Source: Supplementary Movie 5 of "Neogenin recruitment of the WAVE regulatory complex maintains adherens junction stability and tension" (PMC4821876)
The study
The authors use confluent monolayers of Caco-2 cells, a human colonic epithelial line, to ask whether the axon guidance receptor Neogenin has a role at adherens junctions, the cadherin-based contacts between neighbouring cells. They knock down Neogenin with siRNA and examine the junctions and the ring of actin filaments that runs alongside them in each cell.

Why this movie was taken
It is the control for a matching Neogenin-knockdown movie. Live cells were cotransfected with a control siRNA and LifeAct-GFP, which labels F-actin (green; brighter means more F-actin). There is a single panel, a narrow upright strip with black borders. Two neighbouring cells are labelled Cell 1 (left) and Cell 2 (right), with the contact between them running roughly top to bottom. The printed clock runs from 0 to 203 s. The caption gives 2 frames/s, which does not exactly match the file's 299 frames. No scale bar is shown, and the focal height is not stated.

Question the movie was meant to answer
How does F-actin along the contact between two control cells behave over about 200 s?

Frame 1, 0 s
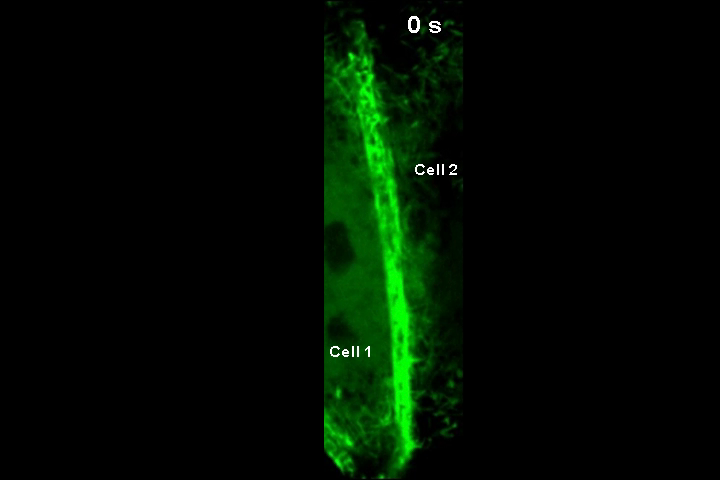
Two neighbouring Caco-2 cells share an adherens junction backed by dense F-actin, which LifeAct-GFP reports. In such epithelia, E-cadherin on each cell binds its partner across the gap, and catenins couple it to actin inside. Arp2/3 and formins build the filaments, while myosin II pulls on bundles running alongside the membrane, so the junction can hold firm while its actin keeps turning over. These cells received control siRNA and should retain Neogenin, so they set the baseline for how steady that actin is over about 200 s.

At the start, the contact is continuous and nearly straight, consistent with a junction under tension, though shape alone cannot measure force. In many stretches F-actin forms two roughly parallel strands joined by cross-links around small dark gaps, probably one bundle from each cell, with the membranes unresolved between them. Toward the lower end the belt is denser; toward the upper end it loosens into a mesh, which could reflect real organisation or a contact tilting through focus. Cell 1 has a diffuse cytoplasmic signal, probably largely unbound probe, and fine filaments near its lower corner, where another of its borders is labelled. Cell 2 carries short, scattered actin structures, possibly microvilli or cortical bundles.

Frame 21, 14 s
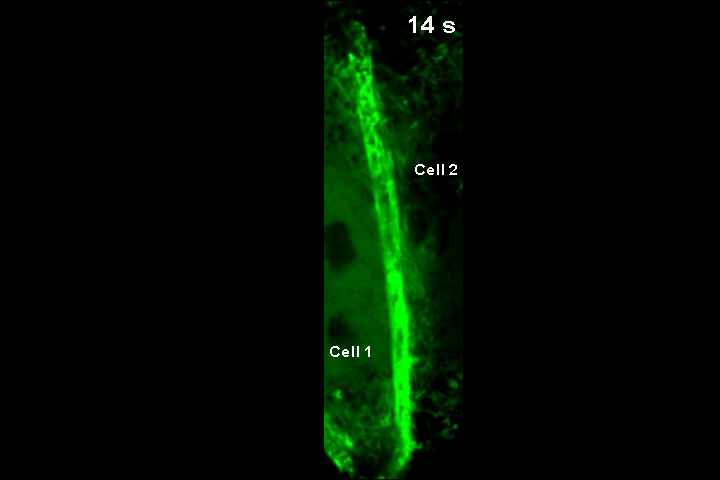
The two cells keep the junctional belt in place while remodelling the F-actin inside it. Over 14 s the contact neither bends, breaks nor shifts noticeably, and its lower half stays dense, as expected if cadherin adhesion and the bundles along each membrane outlast the individual filaments.

The finer network is less fixed. In the loose upper mesh, one ring-shaped gap persists, but just below it the struts thicken and the openings become smaller or change shape by 7 s, and the pattern is not restored by 14 s. In the middle stretch the two strands remain while some links between them become less distinct. Local assembly and disassembly, or myosin sliding filaments together, could each do this; a slight focus change could mimic part of it, and images 7 s apart cannot follow single filaments.

Cell 2's short actin structures also rearrange beside the stable belt, which fits motile microvilli or a labile cortex better than fixed bundles.

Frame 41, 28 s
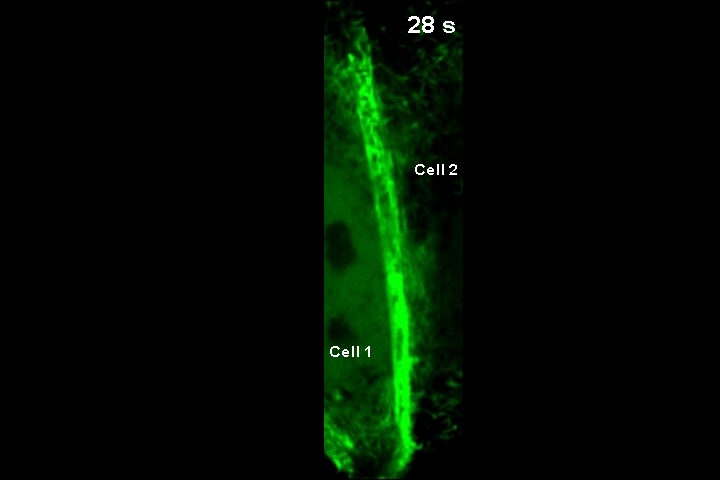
The two cells hold the same belt for another 14 s, with no visible break, bend or loss of overall F-actin, while small parts of its network keep changing. In the upper mesh the ring-shaped gap persists but narrows slightly. The elongated gap beneath it becomes shorter and more sharply bounded by 28 s as the F-actin around it rearranges. New or thickened cross-links could do this, as could myosin drawing existing filaments together; gaps this small are also sensitive to focus.

The dense lower half is not entirely fixed either: a slit between its two strands is clearer at 28 s, probably because links there thinned or moved, while both strands stay continuous.

A short F-actin spur on Cell 2's side of the upper belt keeps its position, suggesting attachment to the junctional cortex. Farther away, Cell 2's short structures change pattern more, so the actin at the contact remains the more persistent population.

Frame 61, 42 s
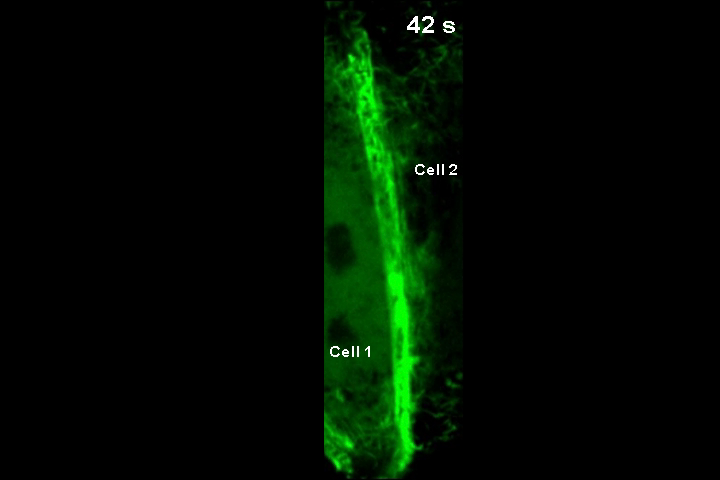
The two cells keep their shared belt in place for another 14 s, and their F-actin turnover again shows mainly as changes in the fine network. In the upper mesh, an elongated gap is still open at 35 s but a little smaller and less distinct by 42 s, as the F-actin around it merges. New filaments or myosin-driven compaction could close it, and a slight focal shift could also blur it. The slit in the dense lower half persists, so that opening lasts at least 14 s.

Both cells provide a contrast away from the belt. In Cell 2, a thin actin process reaching from the upper belt into the cortex keeps its attachment, but its outer part changes course by 42 s, which fits anchorage at the junctional cortex with a freer outer end; the anchoring molecules are not visible here. In Cell 1, a comma-shaped actin structure in the lower cytoplasm keeps dimming and has lost about half of its signal above the cytoplasm since 14 s. Net disassembly or movement out of focus would fit, whereas Cell 1's diffuse signal stays level, so bleaching is unlikely.

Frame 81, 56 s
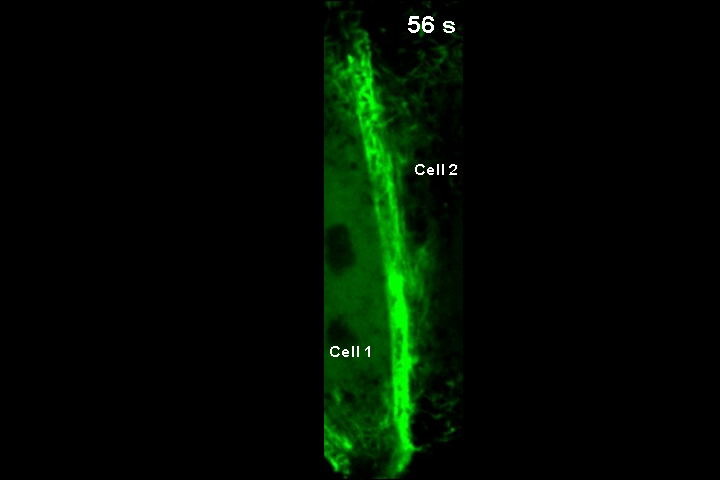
The two cells keep the belt whole and in place for another 14 s, while Cell 2 extends the F-actin process attached to its upper stretch. The short spur seen earlier becomes a thin, nearly straight process by 56 s, with its signal above the surrounding cortex roughly doubling since 42 s. New filaments growing from the junctional cortex would fit, as would loose cortical filaments being gathered into one bundle, or a bundle tilting into focus; images 7 s apart cannot separate these.

In Cell 1's lower corner, a small F-actin spot is distinct in the haze beside the belt at 49 s, then loses its outline by 56 s. A brighter cluster just below keeps both its place and its strength. Brief local assembly followed by disassembly would fit the spot, as would filaments moving through the focal plane.

Within the belt, the slit in the dense lower half persists but looks more subdivided by 56 s, probably by new or shifted cross-links. Below it, a shallow notch appears on Cell 2's side of the belt near its lower end. So far, remodelling in these control cells remains local and preserves the belt.

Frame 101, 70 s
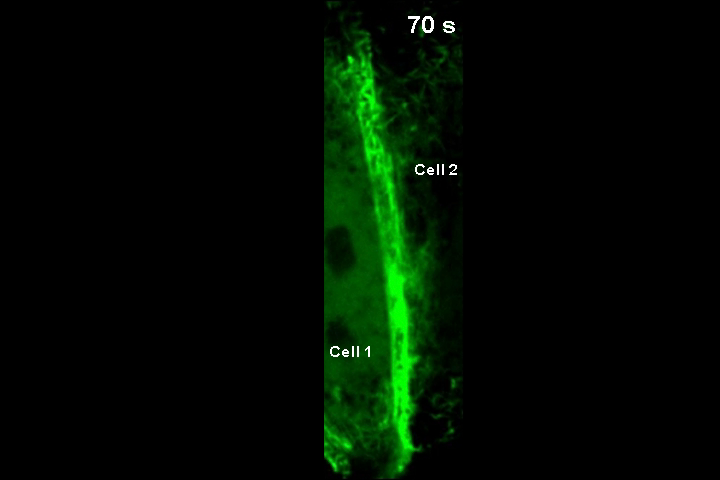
The two cells keep their belt continuous and in place for another 14 s, and parts of the upper mesh now prove fairly durable too. An upper diagonal F-actin strut and the small triangular gap beside it keep their arrangement through 63 and 70 s, changing only slightly in width, and the small ring-shaped gap above them is clearer. Probably this strut is a cross-linked bundle whose filaments can be replaced without losing its form, although LifeAct shows total F-actin rather than turnover.

Cell 2's thin process continues to gain F-actin as it holds its course: it stands out more at 63 and 70 s than at 56 s and now runs straight toward an actin spot in the cortex. Continued assembly or tighter bundling would fit. Cell 2's hazy F-actin patch beside the middle of the belt changes little, dimming slightly only in its upper part.

In the dense lower half, F-actin thins in a spot just below the long slit, so that a new small gap begins to show between the two strands by 70 s. Cortex and belt thus both remodel without visibly disturbing the bundles that run along the contact.

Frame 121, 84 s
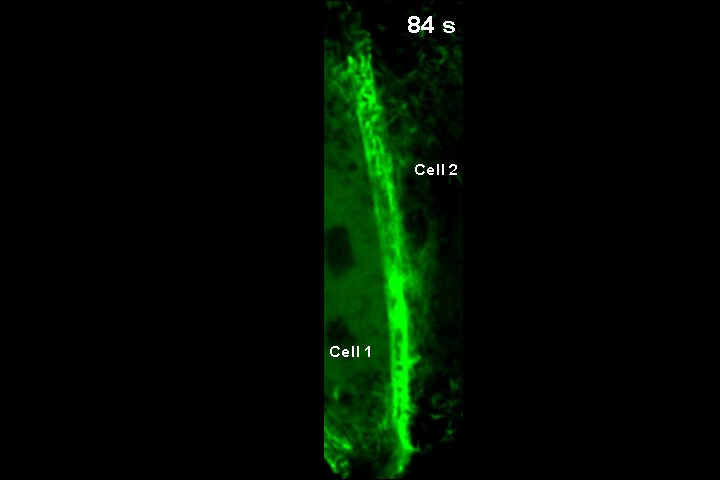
The two cells keep their belt continuous and in place for another 14 s, and the upper diagonal F-actin strut lasts with it. The strut stays diagonal through 77 and 84 s, so this link has held its form for at least 20 s or so. Its surroundings are less fixed: by 84 s the gap above it is smaller, the F-actin just above looks more divided, and the belt's bulge into Cell 2 below it has a sharper edge. Probably neighbouring filaments assemble, disassemble or are pulled into new bundles, though a small focal shift could contribute.

In the dense lower half, the small gap below the slit deepens through 84 s, so that the opening becomes a row of gaps, consistent with links bridging two lasting bundles.

Cell 2's thin process keeps its course and is only slightly fainter by 84 s, as is the actin spot near its outer end. The haze beside the mid-belt holds close to the belt but loses some F-actin in its upper part between 77 and 84 s.

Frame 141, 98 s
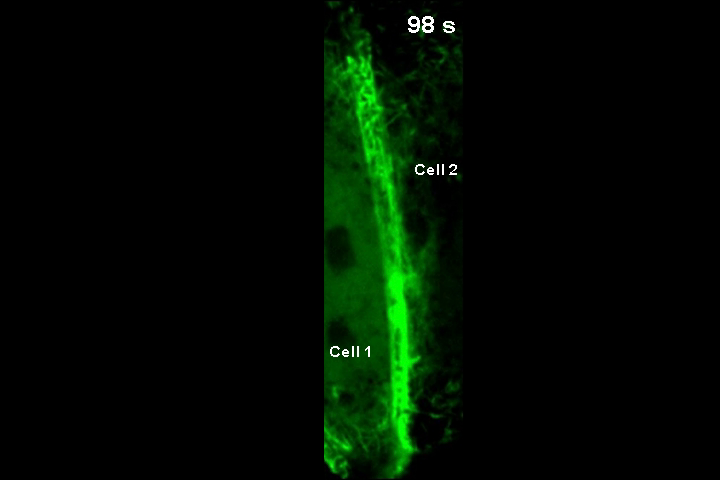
The two cells keep their belt in place for another 14 s, while Cell 2's side of it begins to give way near the lower end. A notch that had been shallow deepens by 98 s, so that the strand on Cell 2's side dims there while Cell 1's strand beside it stays whole. Local severing or disassembly could thin the bundle, as could myosin pulling filaments out of it; the sharp strands next to it argue against defocus.

Above this, the bridges across the long slit thin only a little and the strands on both sides remain intact.

In the upper mesh, a lower diagonal strut is now distinct: two bright F-actin spots lying along one slant are joined in a single band from about 84 s and remain so at 98 s. Growth of a link or bundling of filaments between the spots would fit. An arched loop just beneath also persists, and below that, separate strands blend into a more even F-actin patch by 91 s, which fits new links or compaction, though focus could blur them too.

Cell 2's thin process remains attached and about as distinct as at 84 s.

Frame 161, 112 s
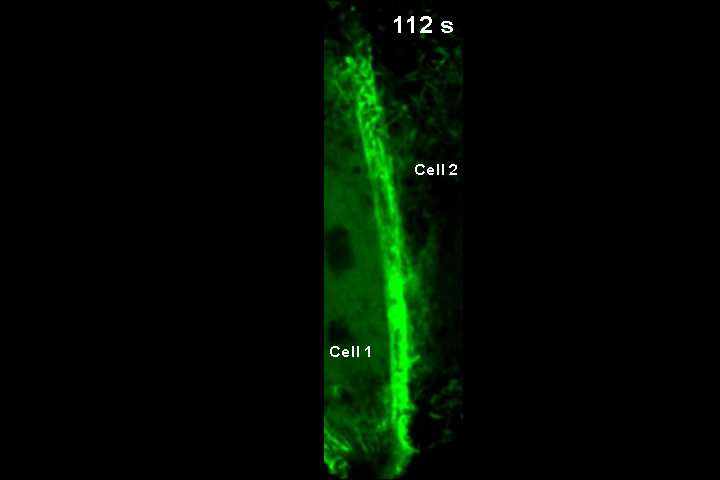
The two cells keep their belt in place for another 14 s, but near its lower end a cleft from Cell 2's side now almost cuts through its dense F-actin. By 112 s the notch reaches nearly to Cell 1's strand, the F-actin below it ends in a small curl, and the contact is bridged there only by dimmer strands. Bundle filaments have probably been severed or pulled apart locally, although the labelled F-actin says nothing about the cadherin bonds or the membranes.

A short way above, the reverse happens: one small gap in the row below the long slit fills with F-actin by 105 s, while its neighbours and the slit stay open, which argues against a focus shift. Loss and gain of F-actin therefore occur side by side along one contact.

In Cell 2, the hazy patch beside the mid-belt loses part of its signal by 112 s. Cell 1's diffuse signal is steady, so net disassembly or dispersal is more likely than bleaching. In Cell 1, the haze beside the lower belt gathers closer to it, perhaps as cortical actin joining the belt, but the images cannot show filaments transferring.

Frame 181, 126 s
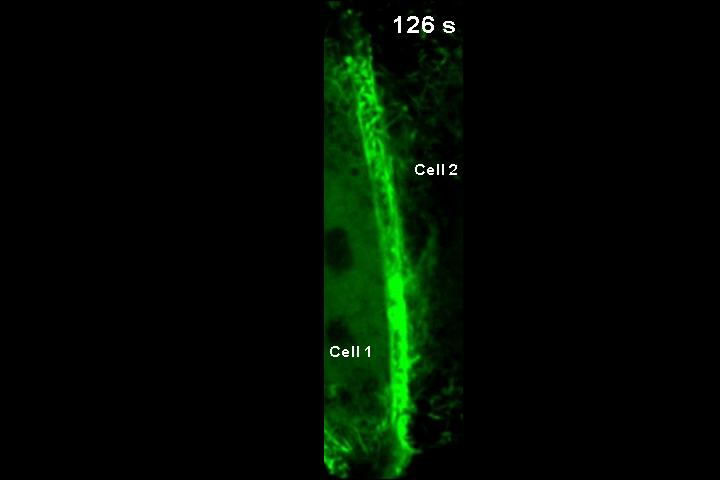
The two cells keep their belt in place for another 14 s, while Cell 2's patchy cortical F-actin gives way to a defined strand. The haze beside the mid-belt keeps fading, and along its outer edge a curved line of F-actin stands out increasingly from its surroundings through 119 and 126 s. Filaments may be bundling there as the looser network disassembles, though a change of focal height could also reveal an existing bundle.

In Cell 1, a comma-shaped structure in the lower cytoplasm dims gradually, losing roughly a third of its signal above the cytoplasm by 126 s but remaining visible. Cell 1's haze beside the lower belt becomes more pointed toward the cytoplasm, so it has not simply merged into the belt. The cluster just below is slightly smaller but keeps its place, which suggests an anchored site.

Within the belt, the long slit looks more divided by 126 s, probably by new or shifted cross-links. The gap that filled below it stays closed, so that gain of F-actin was not momentary. The cleft from Cell 2's side near the lower end also persists, so neither local change is quickly reversed.

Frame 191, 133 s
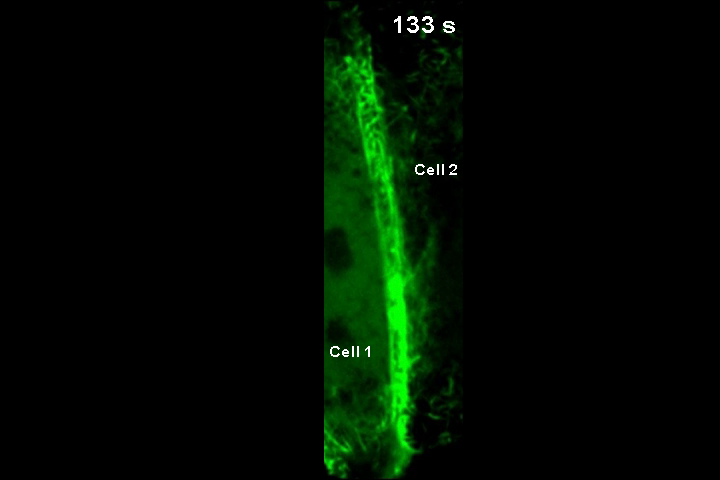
The two cells keep their belt in place for another 7 s, while F-actin links on its upper stretch are rearranged around parts that last. The lower diagonal strut persists, joined now for about 50 s, and so does the arched loop below it. Just above the loop, a short branch that reached into Cell 2 at 126 s is no longer distinct, and a curved strand now runs over the loop along the belt's edge. The branch may have been drawn in against the belt, or it may have disassembled while new filaments formed nearby; a single 7 s step cannot separate these.

Cell 2's thin process dims slightly but stays attached, and the spot at its outer end holds its strength, so a general loss of focus is unlikely. The curved strand along the edge of the fading mid-belt haze also remains. Near the lower end, the cleft still interrupts Cell 2's side of the dense belt, while Cell 1's strand runs past it.

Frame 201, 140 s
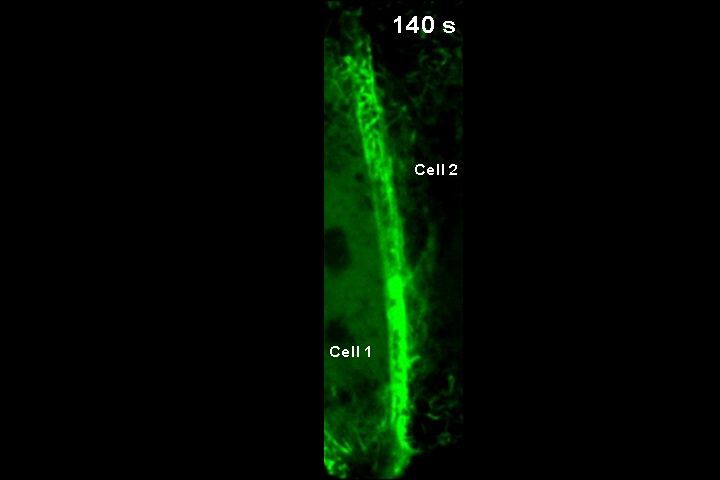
The two cells keep their belt in place for another 7 s, while the curved F-actin strand seen over the upper loop at 133 s already loses its separate identity. By 140 s this strand and the loop's Cell 2 side look like a single thicker band, and the gap inside the loop narrows. Zippering of neighbouring bundles by cross-linkers or myosin would fit, as would loss of one strand while the other thickens; slight defocus could also blur two strands into one. The lower diagonal strut just above stays distinct, so a general loss of focus is unlikely, and this link has now lasted for over 55 s.

In Cell 2's cortex, the thin process remains faint but attached, and the actin spots around it stay in place. Strands of similar size thus differ widely in lifetime within one contact, probably reflecting how heavily they are cross-linked or anchored, which LifeAct alone cannot show.

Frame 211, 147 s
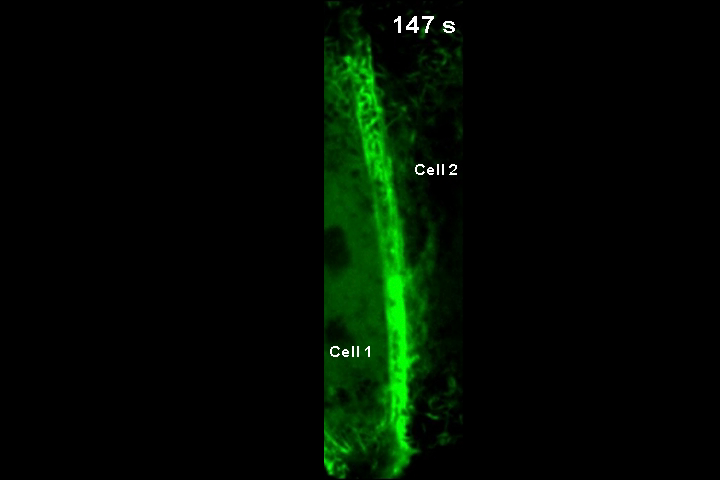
The two cells keep their belt in place for another 7 s, while the upper diagonal strut in its mesh begins to separate from Cell 2's edge of the belt. At 140 s this strut broadens into the edge bundle; by 147 s a faint dark line runs between them, leaving a thin strand along the edge. Links joining the two may have been lost, or tension may have drawn the strut toward Cell 1's side; the movie cannot show which. The lower diagonal strut, a short way along the mesh, keeps its form and has now lasted over 60 s, so defocus is an unlikely cause.

At the top of the dense lower half, an oblique strand that fans from the belt into Cell 2 weakens slightly, and the spur beside the slit dims a little while keeping its length. Cell 2's thin process stays attached but is fainter. The bundles beside these branches hold their course, so the belt does not visibly depend on them.

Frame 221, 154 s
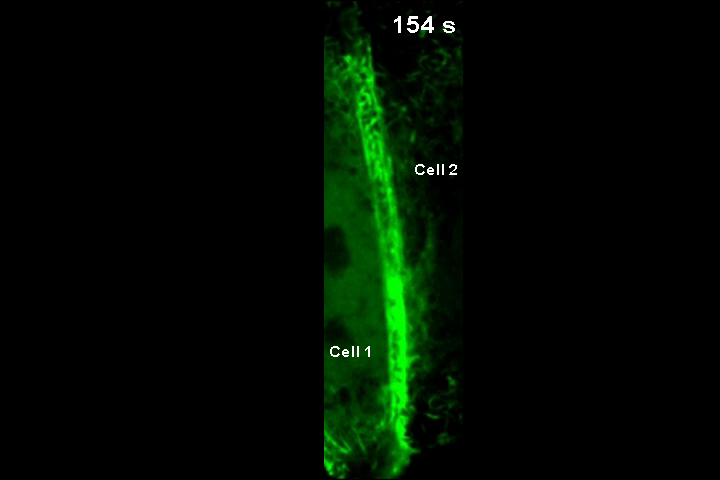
The two cells keep their belt in place for another 7 s, while the upper diagonal strut parts further from Cell 2's edge and turns into a hook. By 154 s a narrow dark slit separates it from the thin strand that remains along the edge, while its other end stays joined toward Cell 1's side. Loss of links at one end of the bundle would fit, with the freed filaments held at the other.

Cell 2 also loses side branches: the spur beside the lower slit shrinks, and the strand that fanned from the top of the dense stretch fades clearly. Disassembly, unbundling or movement out of focus could explain these losses. The thin process on the upper belt and the spot at its outer end hold their faint signal.

The lower diagonal strut survives, joined now for about 70 s, but looks beaded, as a lasting bundle would if its filaments are exchanged unevenly. In the dense lower half, small openings near its top become clearer, while the slit below stays open but divided. Links thus continue to be lost locally beside bundles that hold their course.

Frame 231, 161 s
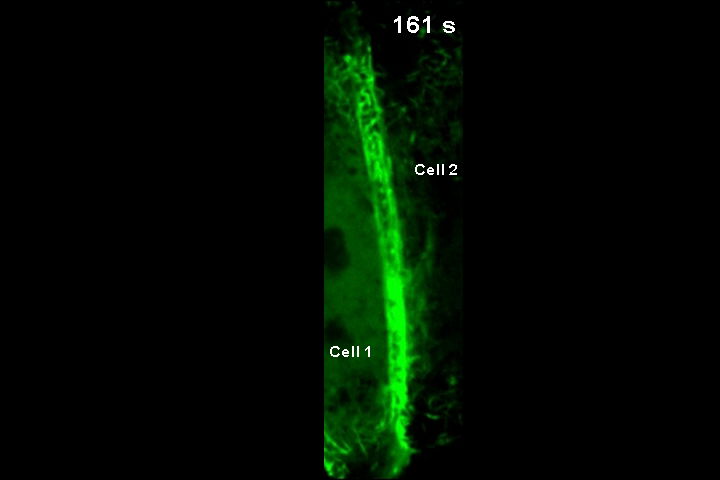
The two cells keep their belt in place for another 7 s, while the hook of F-actin in the upper mesh becomes freer on Cell 2's side. The dark slit between it and the edge strand widens by 161 s, and the hook stays joined toward Cell 1's side. Further loss of links, or retraction of the freed bundle, would fit. The lower diagonal strut nearby behaves differently: it was beaded at 154 s and is now a smoother, more continuous band on the same course after nearly 80 s, so its unevenness was not the start of breakage. Filaments were probably added or slid along it while cross-linkers kept the bundle together, although LifeAct cannot separate these. Two similar links a short distance apart can therefore have opposite fates.

In Cell 1's cortex beside this stretch, a few thin filaments become more distinct, either by bundling or by entering the focal plane. Cell 2's thin process and its outer spot persist faintly. The lower belt shows little change, with its divided slit and the cleft near its end still present.

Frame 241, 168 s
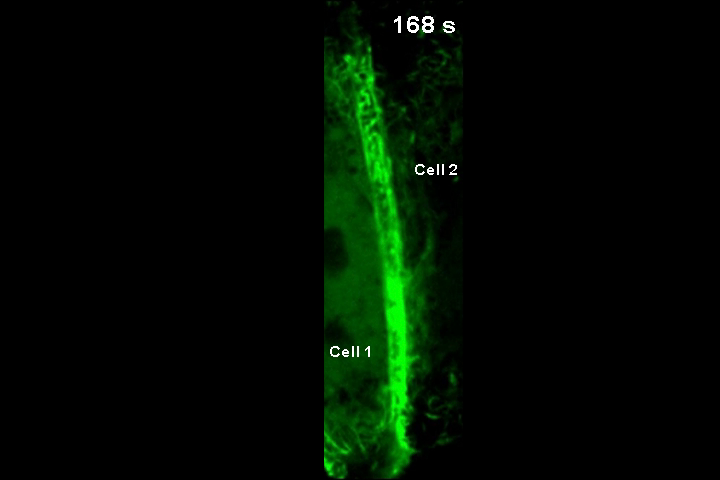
The two cells keep their belt in place for another 7 s, while the upper mesh continues to open around its hook of F-actin. The slit between the hook and the strand along Cell 2's edge is wider and darker by 168 s, while the lower diagonal strut remains distinct on its old course. Links are thus still being lost at this one site, by disassembly or by retraction of the freed bundle.

In Cell 1, the bright cluster beside the lower belt keeps its position and its F-actin content, and the hazy projection above it stays strong against the belt. Both fit anchored sites where loss and gain of filaments balance, although LifeAct cannot show exchange.

Near the lower end, the F-actin route past the cleft becomes slightly brighter, mainly beside Cell 1's strand, though Cell 2's side remains interrupted. The gap between two strands just above it stays open. Cell 1's diffuse signal has changed little, so the differences between these sites are not due to bleaching.

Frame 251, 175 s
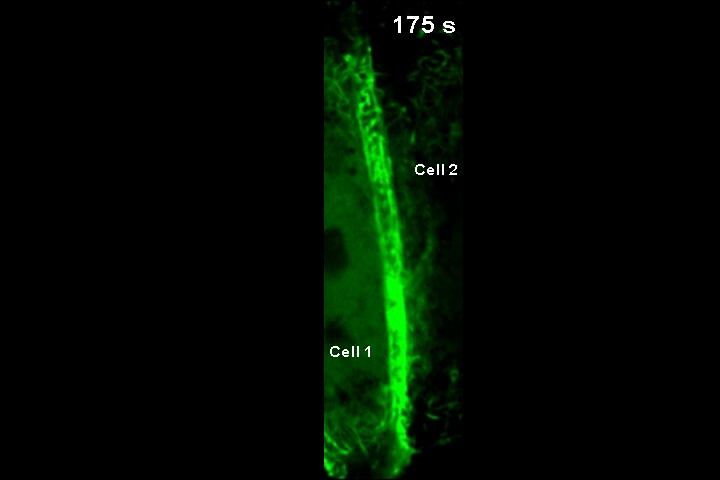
The two cells keep their belt in place for another 7 s, with only small changes in its F-actin. In the upper mesh, the ring-shaped gap, the hooked strand below it and the lower diagonal strut all keep their arrangement, while the slit beside the hook widens a little more. The strut has now lasted about 90 s. Below it, the crown of the arched loop becomes less smooth while both its sides remain, probably because a few filaments were lost or shifted within a cross-linked bundle. In the lower belt, a gap between two strands beside the cleft becomes shallower, probably through new links.

Cell 2's cortex changes more in one place: a short curled actin structure beside the lower belt loses its curl. Disassembly or reshaping of the bundle would fit, and Cell 1's diffuse signal is almost level, so bleaching is unlikely. A short rod-like structure next to it keeps its place, as do the curved strand beside the mid-belt and the thin process with its outer spot. Even in the cortex, then, some F-actin structures are long-lived.

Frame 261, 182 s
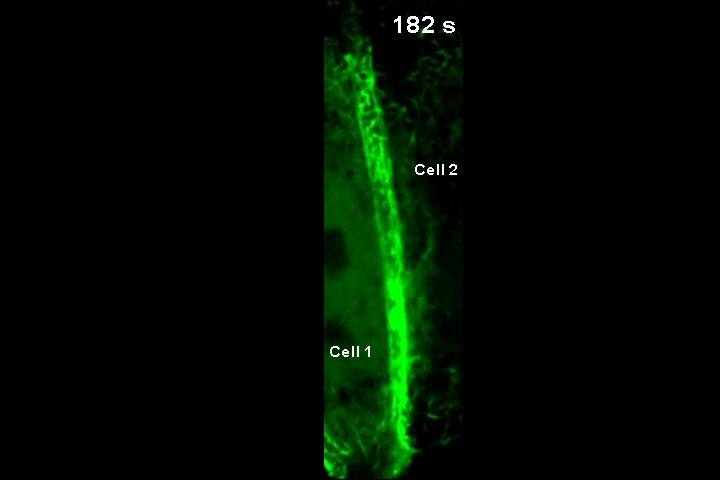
The two cells keep their belt in place for another 7 s, while Cell 1 loses some cortical F-actin beside its lower end. The hazy projection that Cell 1 held against the belt becomes smaller and fainter by 182 s, and the bright cluster below it dims slightly. Net disassembly or unbundling would fit, as would a small local focus change; Cell 1's diffuse signal is level, so bleaching is unlikely.

Inside the adjacent belt, the small gap between two strands becomes shallower, probably through new links or the strands drawing together, and the F-actin route past the cleft is brighter than before. The belt is thus being rebuilt there while the cortex beside it declines.

In Cell 2, a short branch grows out of the upper belt from the arched loop, by local assembly or by filaments swinging into the focal plane. The curved strand beside the mid-belt remains well defined.

